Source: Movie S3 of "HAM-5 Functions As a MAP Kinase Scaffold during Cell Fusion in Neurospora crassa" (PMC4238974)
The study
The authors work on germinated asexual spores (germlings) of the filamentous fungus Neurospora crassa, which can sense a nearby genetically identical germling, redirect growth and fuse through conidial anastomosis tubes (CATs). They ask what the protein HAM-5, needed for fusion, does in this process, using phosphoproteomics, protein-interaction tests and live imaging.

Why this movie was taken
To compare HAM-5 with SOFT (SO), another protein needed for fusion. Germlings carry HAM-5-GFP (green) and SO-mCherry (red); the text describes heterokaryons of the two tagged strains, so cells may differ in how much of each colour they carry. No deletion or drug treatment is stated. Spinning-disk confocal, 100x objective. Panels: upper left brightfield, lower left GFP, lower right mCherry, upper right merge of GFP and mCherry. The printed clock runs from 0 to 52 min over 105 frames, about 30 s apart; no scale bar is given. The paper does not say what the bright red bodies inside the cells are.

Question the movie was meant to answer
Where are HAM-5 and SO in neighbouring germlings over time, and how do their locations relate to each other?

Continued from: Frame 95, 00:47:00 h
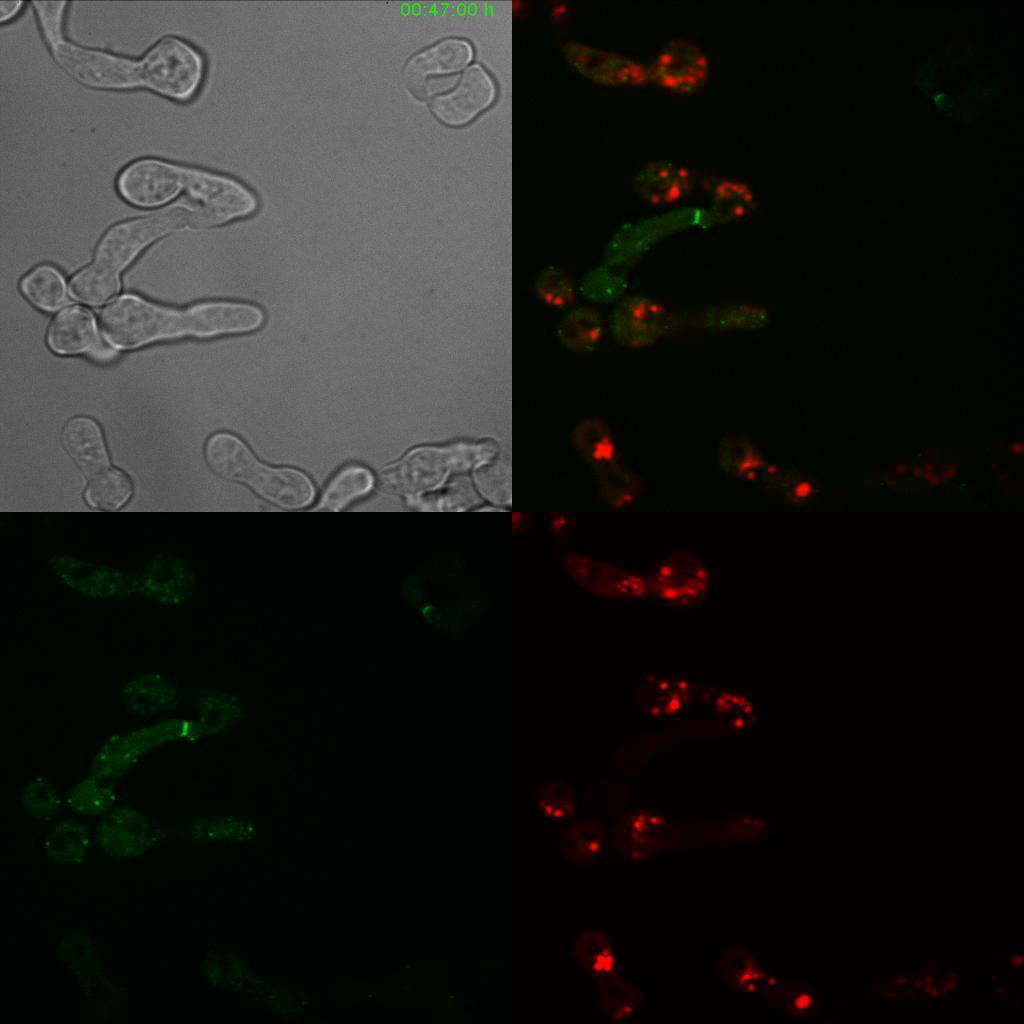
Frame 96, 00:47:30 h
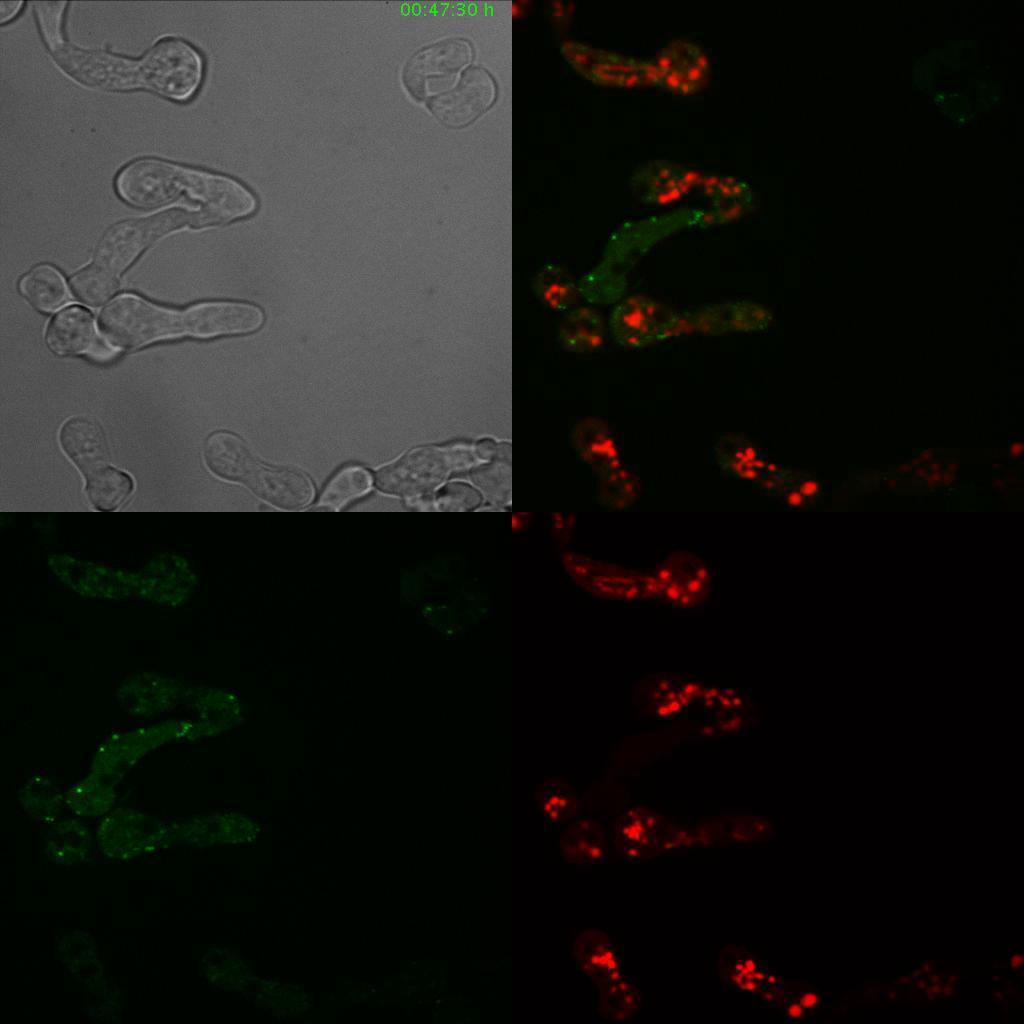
The HAM-5-rich germling is moving from a continuous assembly at the contact to separate ones. Its HAM-5-GFP bar becomes a cluster of puncta, and spots stand out along the germ tube edge and near the spore neck. Breakup about two and a half minutes after onset is close to earlier rounds, so the cell is still running its usual sequence although mixing has begun. The focal plane also shifted, as outlines change across the field, so part of the bar's breakup and the sharper edge puncta may be a different optical slice.

Puncta appear along the edges of the large germling's spore and at the bent germling's germ tube end. Because this is so widespread, the bent cell's spots cannot be taken as HAM-5 passing through a pore. The diffuse signals are better evidence: the smooth mCherry in the HAM-5-rich cell is close to its plateau in both tube and spore, and the bent germling's diffuse HAM-5-GFP edges up further.

The uppermost germling's mCherry bodies now include long tubules in the germ tube, again typical of vacuoles; no SO cap is resolved.

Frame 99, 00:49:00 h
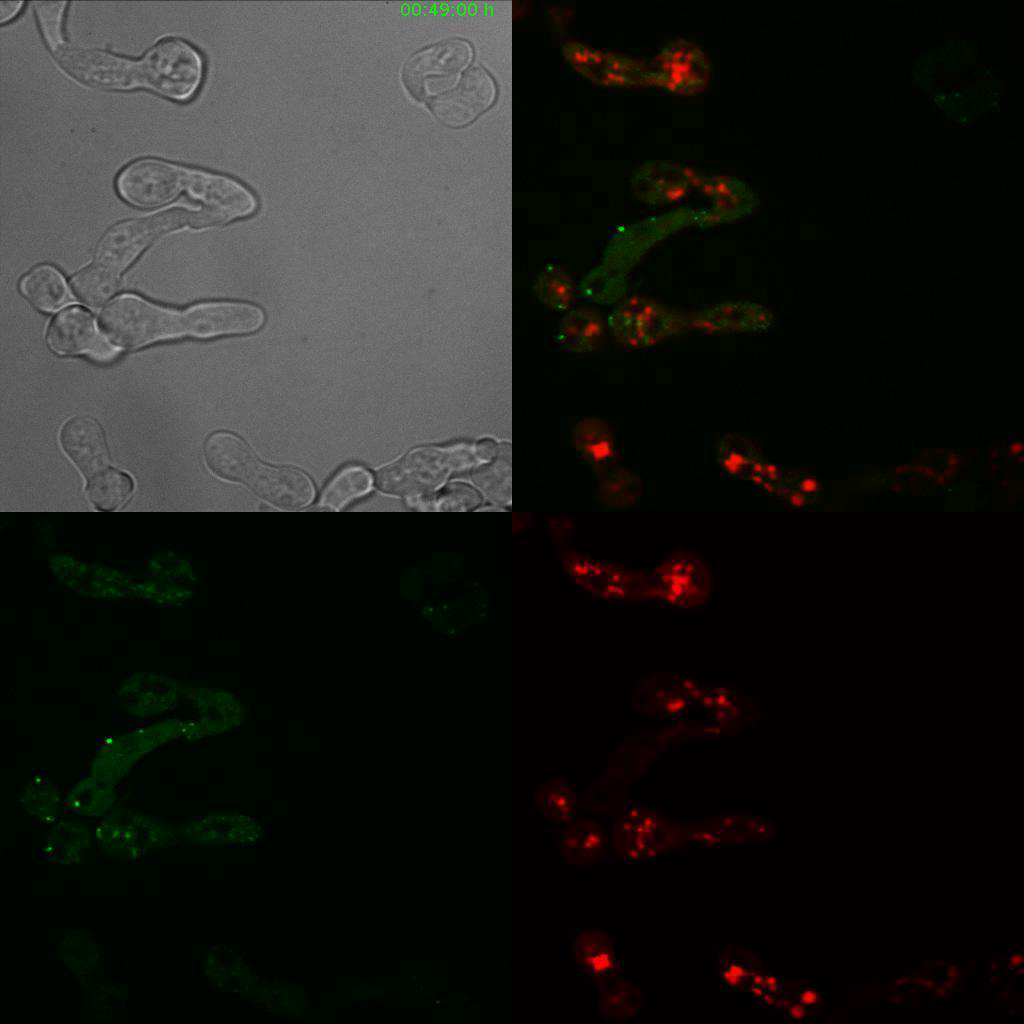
The HAM-5-rich germling is beginning its sixth release, about four minutes after onset and close to its usual timetable. HAM-5-GFP stays clustered at the contact through 48:30, then dwindles to a few faint puncta by 49:00. A bright flank spot and a spore-end spot remain, perhaps late assemblies like those that outlasted the cap before.

The two partners are approaching a common cytoplasm. Smooth mCherry has levelled off in the HAM-5-rich tube and spore, while the bent germling's diffuse HAM-5-GFP is now about half again as bright as before 45 min, in its spore as well as its bulge. The HAM-5-rich cell has dimmed over the same period, and the large and uppermost germlings have changed much less. Reciprocal exchange of this kind argues for an open pore, though the opening itself is not resolved.

The large germling below runs later: strong HAM-5 puncta stand out in its spore at 48:00 to 48:30 and are weaker by 49:00. The small spores keep theirs at the periphery, so synchrony remains loose. In the lowest left germling, scattered vacuole-like mCherry bodies gather into one compact mass by 48:00, through clustering or fusion.

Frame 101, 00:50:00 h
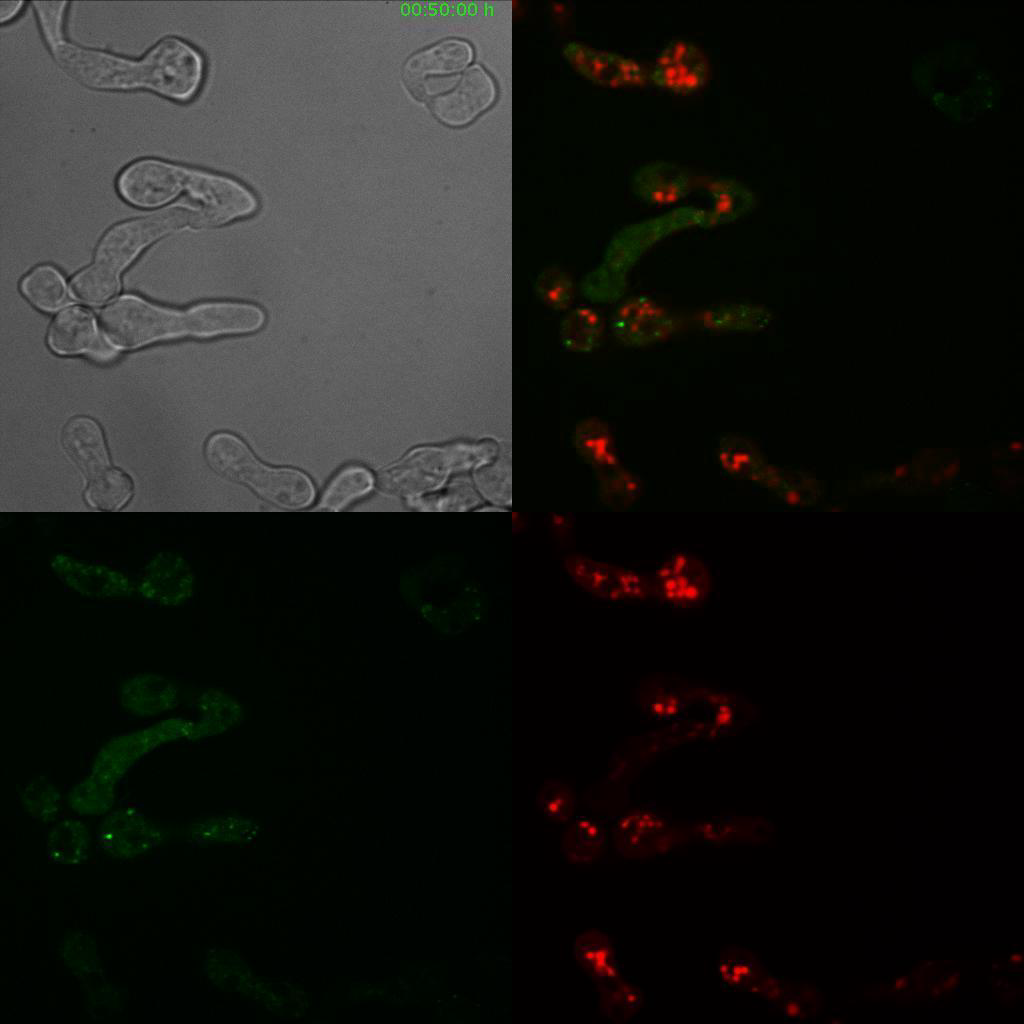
The HAM-5-rich germling has finished its sixth release and now appears to pass organelles, as well as soluble protein, with the bent germling. Its bright HAM-5-GFP flank and spore-end spots are gone by 50:00, when the protein is dispersed with only traces at the contact. This loss follows the last by about seven minutes rather than nine, so the rhythm may be changing around fusion.

Discrete mCherry bodies appear along the HAM-5-rich tube at 49:30, some in gaps in the GFP signal, and small ones extend toward its spore by 50:00. They come more than four minutes after the smooth mCherry first entered. Vacuoles may be crossing the pore, or resident vacuoles may be receiving labelled contents. The bent germling remains somewhat dimmer in HAM-5, so mixing is incomplete, and the opening itself is not resolved.

The upper small spore loses its HAM-5 puncta, while the lower spore and large germling keep theirs, so release remains staggered.

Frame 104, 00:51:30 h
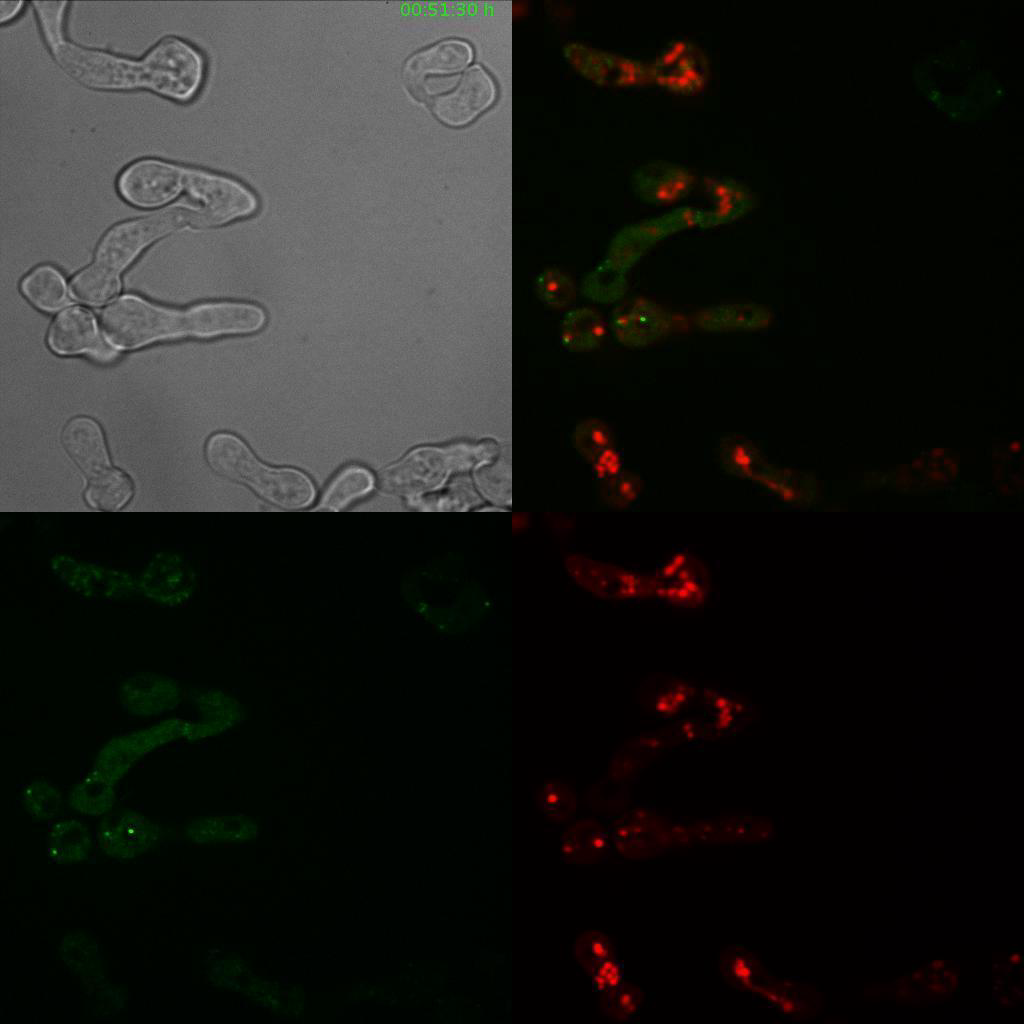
The fused-looking pair goes on exchanging contents, and the case for an open pore strengthens. Bright mCherry bodies appear on the HAM-5-rich side of the contact at 51:00, drawn out along the tube, and by 51:30 several lie in its tip with a fainter one farther back. Because the bent germling's bulge held a crowd of such bodies just before, vacuoles are probably passing through. The spore of the HAM-5-rich cell contains a large round compartment that excludes HAM-5-GFP and stays unlabelled by mCherry; if it is a vacuole rather than a nucleus, transfer fits better than labelling of resident vacuoles. HAM-5-GFP in the two cells near the contact now looks more alike, as mixing would produce, though the pore itself remains unresolved.

HAM-5 stays off at the contact, with only a few small puncta near the spore neck. At the previous pace, the next cap would not yet be due, so this does not show that the oscillator has stopped. The large germling loses its germ tube puncta but keeps a bright spore spot.

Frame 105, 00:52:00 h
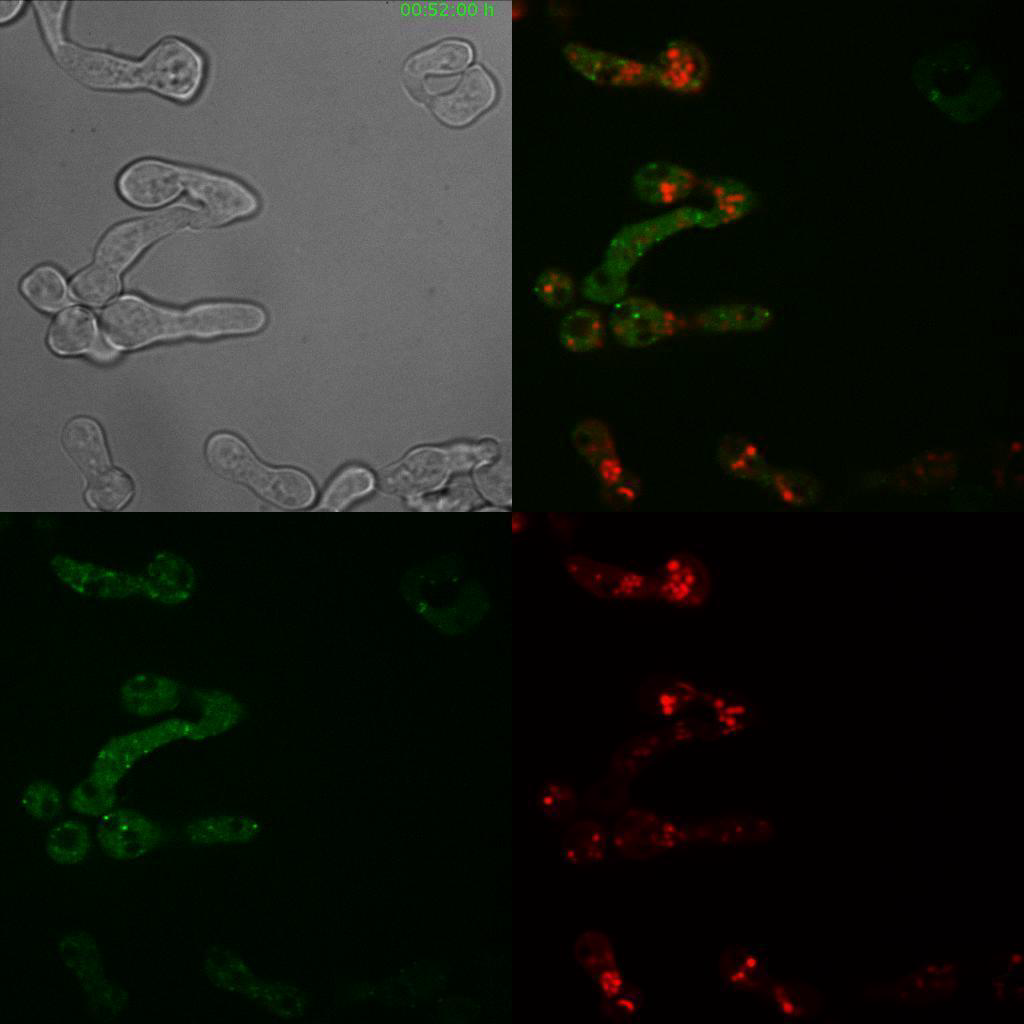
The fused pair keeps mixing its contents as the movie ends. Small mCherry bodies that sat mainly at the tip of the HAM-5-rich tube at 51:30 are now strung from the contact back to mid-tube, while its spore stays almost free of them. A supply spreading inward from the contact fits vacuoles crossing a fusion pore, although the pore itself is never resolved. HAM-5-GFP runs on into the bent germling at about four fifths of the tube's brightness, the same ratio as just before; every cell and the background brighten in this frame, so that is not new transfer.

A small HAM-5 spot at the contact and fine puncta along the tube could begin a seventh round, slightly early at about seven minutes after the last onset. The focal plane has shifted and no cap has formed, so whether the oscillator survives fusion stays open. The large germling shows a HAM-5 spot at its germ tube tip.

Over the movie, HAM-5 cycled repeatedly at one tip of this pair, and an SO rim appeared at the opposing tip during each of the first four rounds, before crowding by vacuole-like bodies hid it. SO and HAM-5 on facing tips thus behaved as opposite partners; SO within the HAM-5-rich tip could not be followed.

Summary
Neurospora germlings find genetically identical neighbours and fuse, and earlier work showed partner tips taking turns recruiting MAK-2 and SO. Here one HAM-5-rich germling repeatedly assembled HAM-5 at the tip facing a bent neighbour. A cap was present at 0:00, and caps began again near 9, 18:30, 27:30, 37 and 45 min. Each broke into puncta and dispersed after roughly five to six and a half minutes, while the diffuse cytoplasmic HAM-5 rose and fell in the opposite sense, as expected if one protein pool is reused. In the first four rounds the bent partner's bulge gained an SO rim opposite the cap and lost it as HAM-5 left. A dimmer distant pair passed HAM-5 back and forth between its two cells from the start until its ends met, and probably afterwards.

The main tip grew forward, reached its partner by about 33 min and kept cycling in contact. At about 45 min smooth mCherry entered the formerly SO-poor tube and soon its spore. Over the next minutes the tube's HAM-5-GFP dropped and the bent partner's rose by about half, with much smaller changes in neighbouring cells. Discrete mCherry bodies followed at 49:30. A fusion pore almost certainly opened, though it was not resolved.

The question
The movie answers most of this. HAM-5 alternates between apical caps with cytoplasmic puncta and full dispersal, as shown by the cap at 0:00, the dispersed states at 17:30 and 34:00, and the bar at the contact at 47:00. SO in the bent partner was mostly diffuse, but a rim lined its bulge at about 2 to 4, 11 to 13, 19:30 to 23 and 29:30 to 32:30 min, each time while HAM-5 capped the facing tip. In views clear of mCherry bodies the edge was about 1.7 times as bright as the interior during HAM-5 on-phases and about equal to it in off-phases; the opposite end of the same cell did not change this way. So HAM-5 and SO sit on opposing tips at the same time, which matches the opposite phases reported for HAM-5 and SO in communicating hyphae (PMC4239118). The remaining limits are that the off-phase has few clear views, vacuole-like mCherry bodies hid the bulge from about 34 min, and the HAM-5-rich cell lacked visible SO before fusion. Exclusion of the two proteins from the same tip was therefore not tested directly.

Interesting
1. HAM-5 assembles first at the tip, then along the flanks and, one to two minutes later, at the spore end, yet both ends clear within about a minute of each other in most rounds. A cell-wide switch could drive release; MAK-2 is thought to phosphorylate HAM-5 and so end the phase (PMC13075794). The sequence is well supported, the cause here is a guess. Rapid inhibition of an analogue-sensitive MAK-2 in mid-cycle would test it.

2. Touching cells in the cluster gain and lose puncta one or two minutes behind the HAM-5-rich cell, whereas the isolated uppermost germling shows no clear match. They may share a diffusible cue. Confidence is low to moderate, because there are few cycles and focus drifted late. Longer z-stacks comparing touching and isolated cells would help.

3. Fusion may be staged: smooth mCherry entered at about 45 min, just as HAM-5 built its sixth assembly at the contact, and vacuole-like bodies followed more than four minutes later. A pore might first pass soluble protein and then widen, and HAM-5 cycling ran at least one further round after mixing began. Confidence is high for transfer, low for a widening pore. Free cytosolic fluorophores, a vacuole membrane marker and electron microscopy could test this.

